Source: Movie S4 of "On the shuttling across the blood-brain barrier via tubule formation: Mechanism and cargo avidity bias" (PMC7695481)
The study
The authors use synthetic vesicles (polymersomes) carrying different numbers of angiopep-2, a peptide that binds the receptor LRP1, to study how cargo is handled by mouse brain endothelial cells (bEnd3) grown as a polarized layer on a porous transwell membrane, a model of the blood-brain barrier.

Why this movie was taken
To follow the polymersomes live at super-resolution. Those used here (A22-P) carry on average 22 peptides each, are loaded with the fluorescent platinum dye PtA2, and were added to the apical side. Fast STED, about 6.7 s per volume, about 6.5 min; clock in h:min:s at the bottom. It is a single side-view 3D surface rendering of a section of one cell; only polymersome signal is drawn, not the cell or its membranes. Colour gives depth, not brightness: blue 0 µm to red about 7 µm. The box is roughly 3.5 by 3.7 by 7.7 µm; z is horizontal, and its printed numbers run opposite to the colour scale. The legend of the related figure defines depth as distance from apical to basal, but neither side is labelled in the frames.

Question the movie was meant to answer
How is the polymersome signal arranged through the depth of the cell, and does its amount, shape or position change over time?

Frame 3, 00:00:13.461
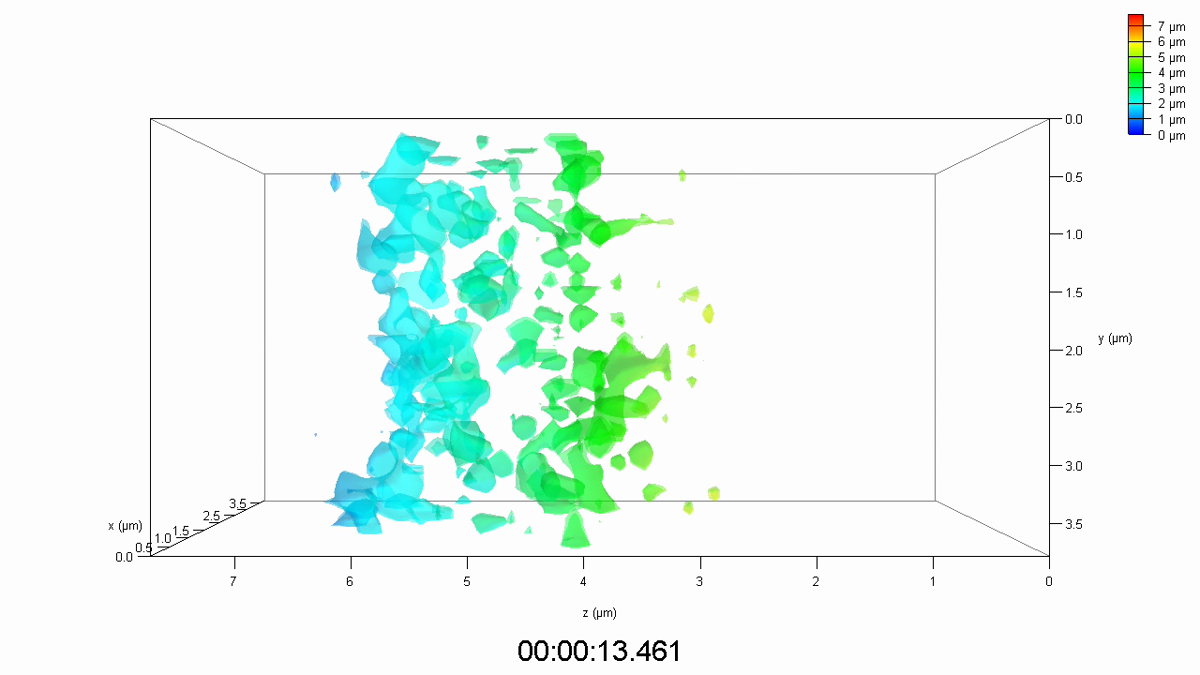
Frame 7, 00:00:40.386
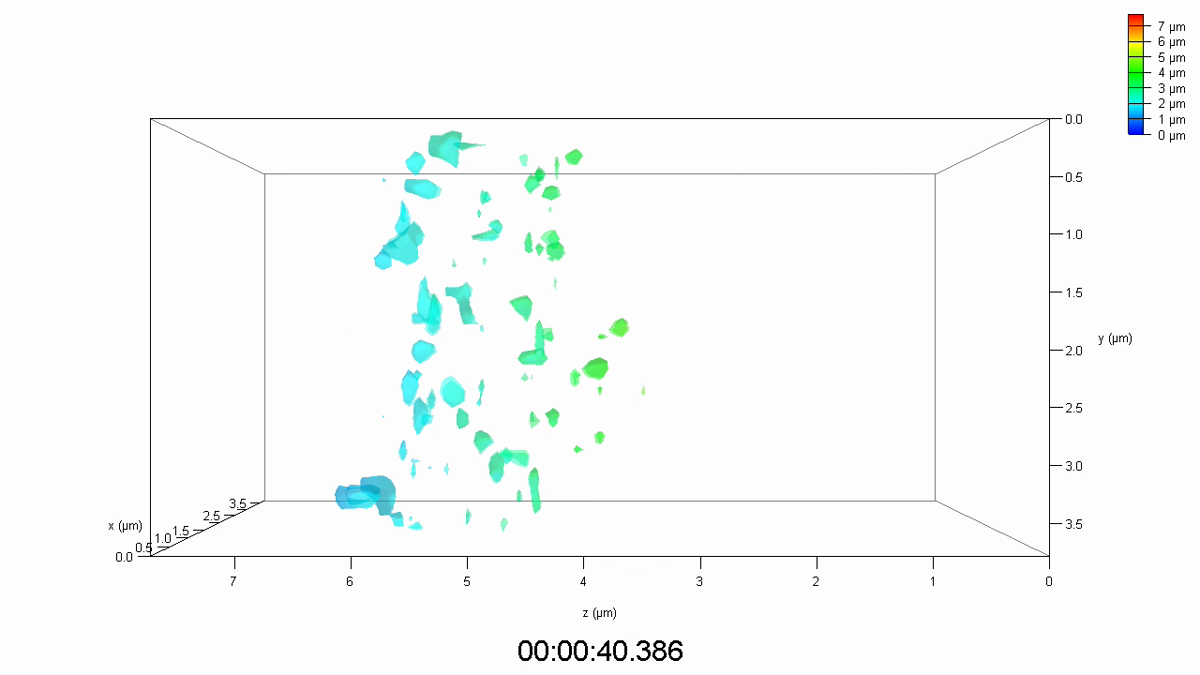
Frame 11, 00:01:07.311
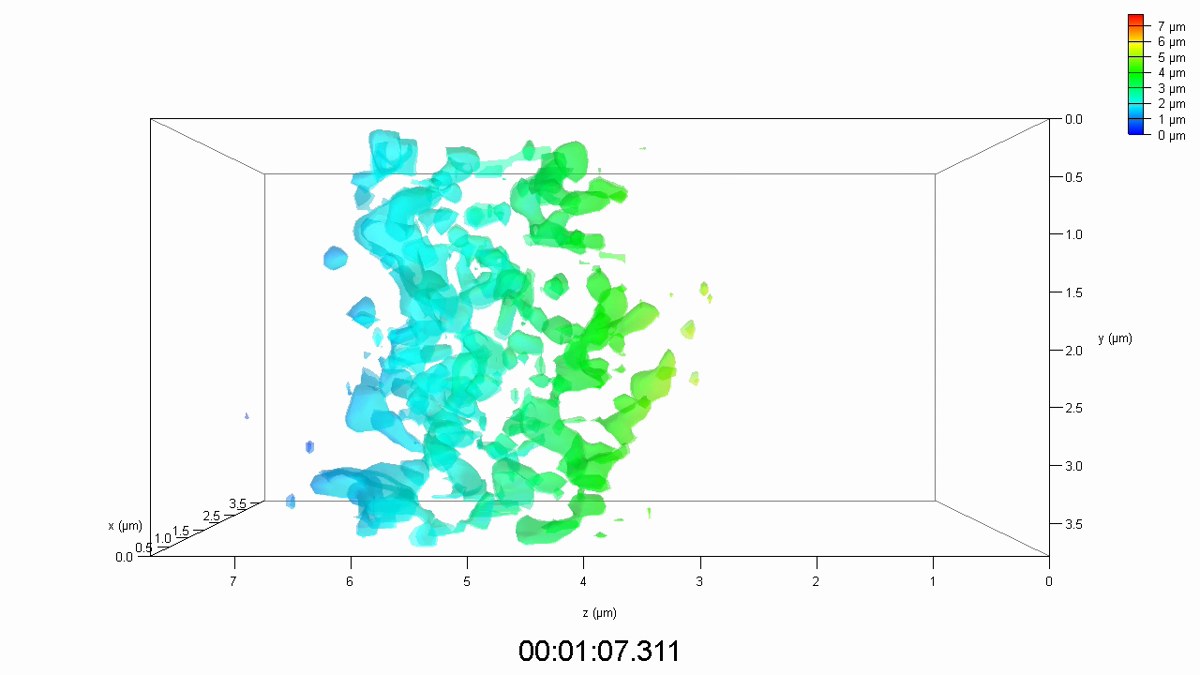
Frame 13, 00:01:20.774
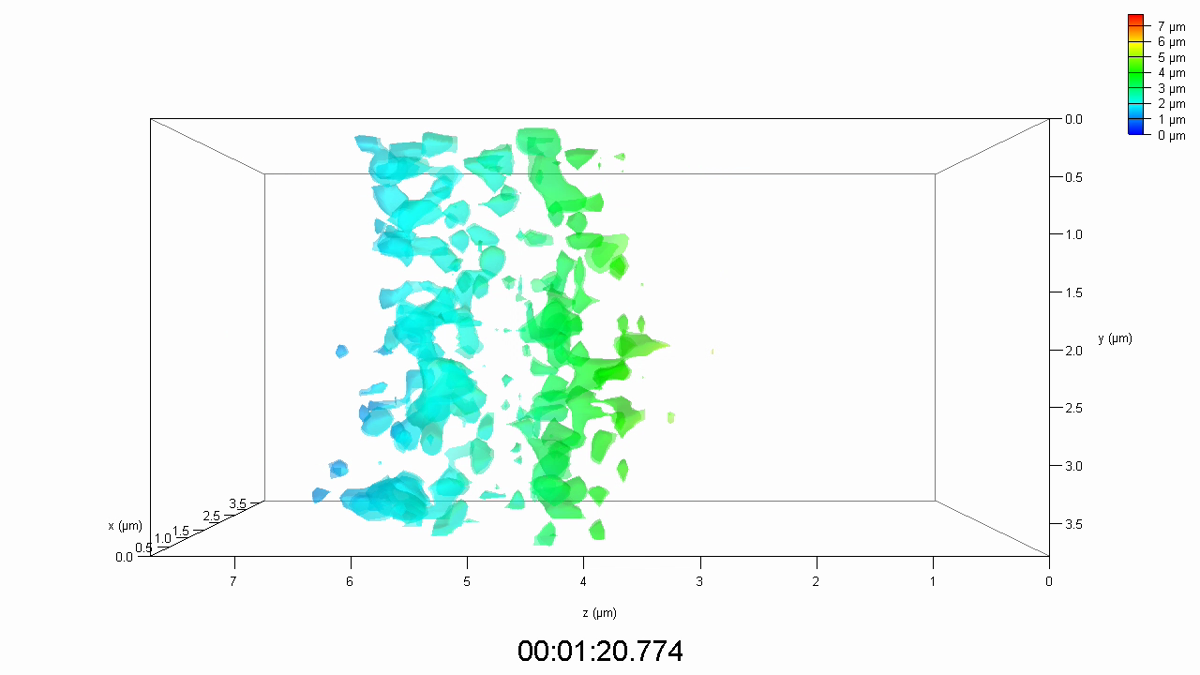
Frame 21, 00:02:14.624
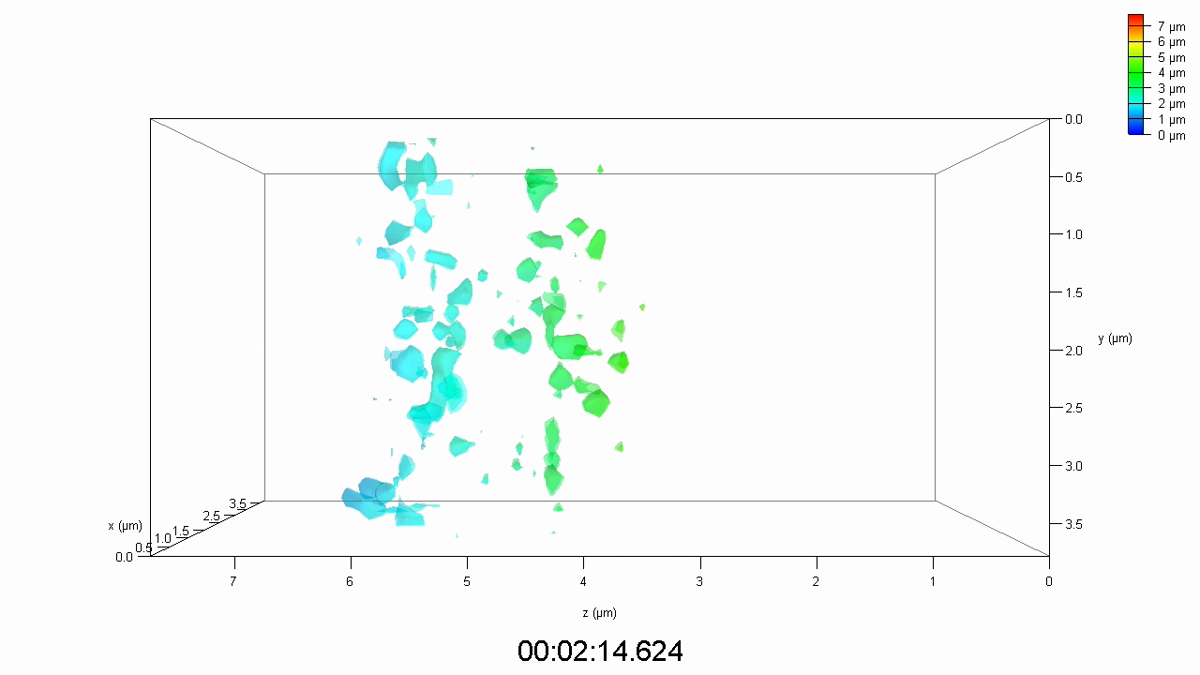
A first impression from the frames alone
The two cargo layers look bowed in parallel, with a recurring deep bulge near mid-section. Seen: in many volumes (frames 6, 7, 21, 24, 29, 36) the shallow layer lies nearer the shallow side at both ends of the y range and deeper at about 2-2.5 µm. The deeper margin often reaches farthest at a similar y (frames 3, 4, 11-14, 16-17, 24, 27, 34, 38-39, 51), and isolated deep bodies recur there (19, 41, 56, 58). The cargo bodies change while this contour returns, and the notes do not describe it. Inference: polymersomes may follow a lasting curved surface, such as two cell faces, a nuclear contour, or a cell sagging over a support pore. A brighter field centre should push both margins outward, but the shallow layer bends inward, so vignetting alone fits poorly. The bow is only a few tenths of a micrometre, so perspective and noise need testing.

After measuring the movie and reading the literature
One lasting deep pocket, not two bowed layers
In this one recording of one cell, rebuilt in 3D from three views, the two cargo layers are not matching curved sheets: the bulge seen from the side is mostly one fixed spot where cargo lies deeper, whose cause could not be tested.

First, what could not be tested: there is one field of one cell, no membrane, nucleus or pore label, and no raw stack. The cause of any contour is therefore open.

The first reader saw two cargo layers bowed in parallel, with a bulge recurring near mid-section. Colour encodes depth and the paper's top and bottom views show the same volumes, so the rendering can be turned back into 3D points. The two views agree at zero shift in 6 of 6 frames tested.

The recurring bulge is real, but it is one pocket near x 1.4, y 2.2 um, not a ridge across the section. Cargo there is deeper than the rest of the deep layer in 59 of 60 volumes, by 0.27 um on average. Chosen from either half of the movie, the same spot ranks first of 144 in the other half. It persists while the layer drifts by 0.28 um, and is clearest in the sparsest volumes.

One result weakens it. Places with more drawn cargo also tend to look deeper (r 0.75); with that removed the pocket keeps 0.205 um but drops to fourth of 144. A dense deposit drawn thicker is thus a live rival, although the shallow layer at the same place is also deeper, in 48 of 60 volumes, where thickening should push it outward. Nor is the pocket filled by one constant body: no 0.1 um column holds deep cargo in more than 43% of frames.

The parallel bow does not survive. In the near half the shallow layer is deeper at mid-section than at the low-y end in 59 of 59 volumes, but than at y 2.6-3.1 in only 20 of 59; one lasting body at the far end completes the arc. In the far half the first figure is 5 of 59. The layers' depth maps correlate at 0.24, within the random range, and the bow terms are ordinary against displaced maps, though an injected common bow is recovered. The mean bow, about 0.1 um, is half a slice step.

Each layer does keep its own uneven relief: maps from the two halves agree at 0.81 and 0.70. Cargo at lasting sites on two uneven cell faces would fit; that is inference.

The source paper has part of this. Figure 6 draws membranes bowed towards basal and a V-shaped basal tip, without comment. Its text says confocal events recur in the same spot, and figures S6 and S9 place cargo in the pores. What is left is small: the layers do not match, and one site stays deeper.

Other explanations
1. Both layers bowed in parallel (sagging cell, nuclear contour). For: in the slab x 1.1-1.8 both layers dip near y 2.2-2.6; the shallow layer is deeper at the pocket in 48 of 60 frames; both y2 terms negative. Against: far half reversed at the low-y end (deeper in 5 of 59); near half not deeper than y 2.6-3.1 (20 of 59); map r 0.24, P 0.12; roll P 0.14-0.15; frame-to-frame correlation of the two dips -0.14. About 12% over the whole field; a small local shared dip is not excluded. Nuclear contour: untested, no nuclear label in this recording.

2. Denser or brighter deposit drawn thicker, or fixed background shaped by deconvolution. For: area-depth r 0.75; drawn area at the pocket 1.64x the layer mean; Huygens deconvolution. Against: larger excess in sparse volumes, correlation with amount -0.23, residual 0.205 um after area, shallow side not pushed outward. About 20%; needs raw data.

3. Perspective. For: the shallow bow is larger in columns than by hue. Against: the pocket row is equal in both (3.53 v 3.52 um) and appears from S3 and S5. 3% for the pocket; a real contributor to the shallow arc.

4. Chance. Against: held-out rank 1 of 144 both ways. Under 2% for the pocket; the field-wide bow does fail its roll test.

As a cause within the best explanation: cargo at a support pore. For: 400 nm pores, cargo in pores in figs S6, S9. Against: pocket wider than one pore; no pore imaged. About 25%.

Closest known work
Nearest: PMC7695481 (source, opened). Same recording; draws the bowed membranes, and reports same-spot events at confocal scale. Left as new: a depth map of each layer, the finding that they do not match, and one pocket in one field. 
PMC7765129 (opened by keyword): review of BAR proteins, tubules and glycocalyx in brain endothelial transcytosis; curvature of carriers, nothing on cell-face relief in the passages read. 
PMC9830855 (opened by keyword): transferrin receptor on apical and basal faces of brain endothelial cells on 0.4 um pore inserts, expansion microscopy; fixed cells, another receptor, no curvature in the passages read. 
PMC7443568 (not opened, abstract only): plasma membrane topography varies within a cell; no cargo. 
Searches at checks gave nothing closer.

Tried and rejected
Field-wide parallel bow: rejected (far-half reversal, weak map match, roll null). Near-half bow: reduced to a step plus one end body (20 of 59 against y 2.6-3.1). Pure perspective: rejected for the pocket, kept as part of the shallow arc. Bright-centre thickening: not excluded (area r 0.75), though sparse volumes and the shallow side speak against it. Occlusion in one view: S3-only and S5-only maps match pooled maps (r 0.94-0.99). Layer cut: shallow map stable for splits 2.4-3.1 um (r 0.95-1.00). Repeated frames: none. Withdrawn as evidence: centroid SD, presence in 60 of 60 frames, and median y of the deepest bodies. Limits: hue shows depth banding; isosurfaces carry no intensity; neighbouring windows overlap and frames are not independent.

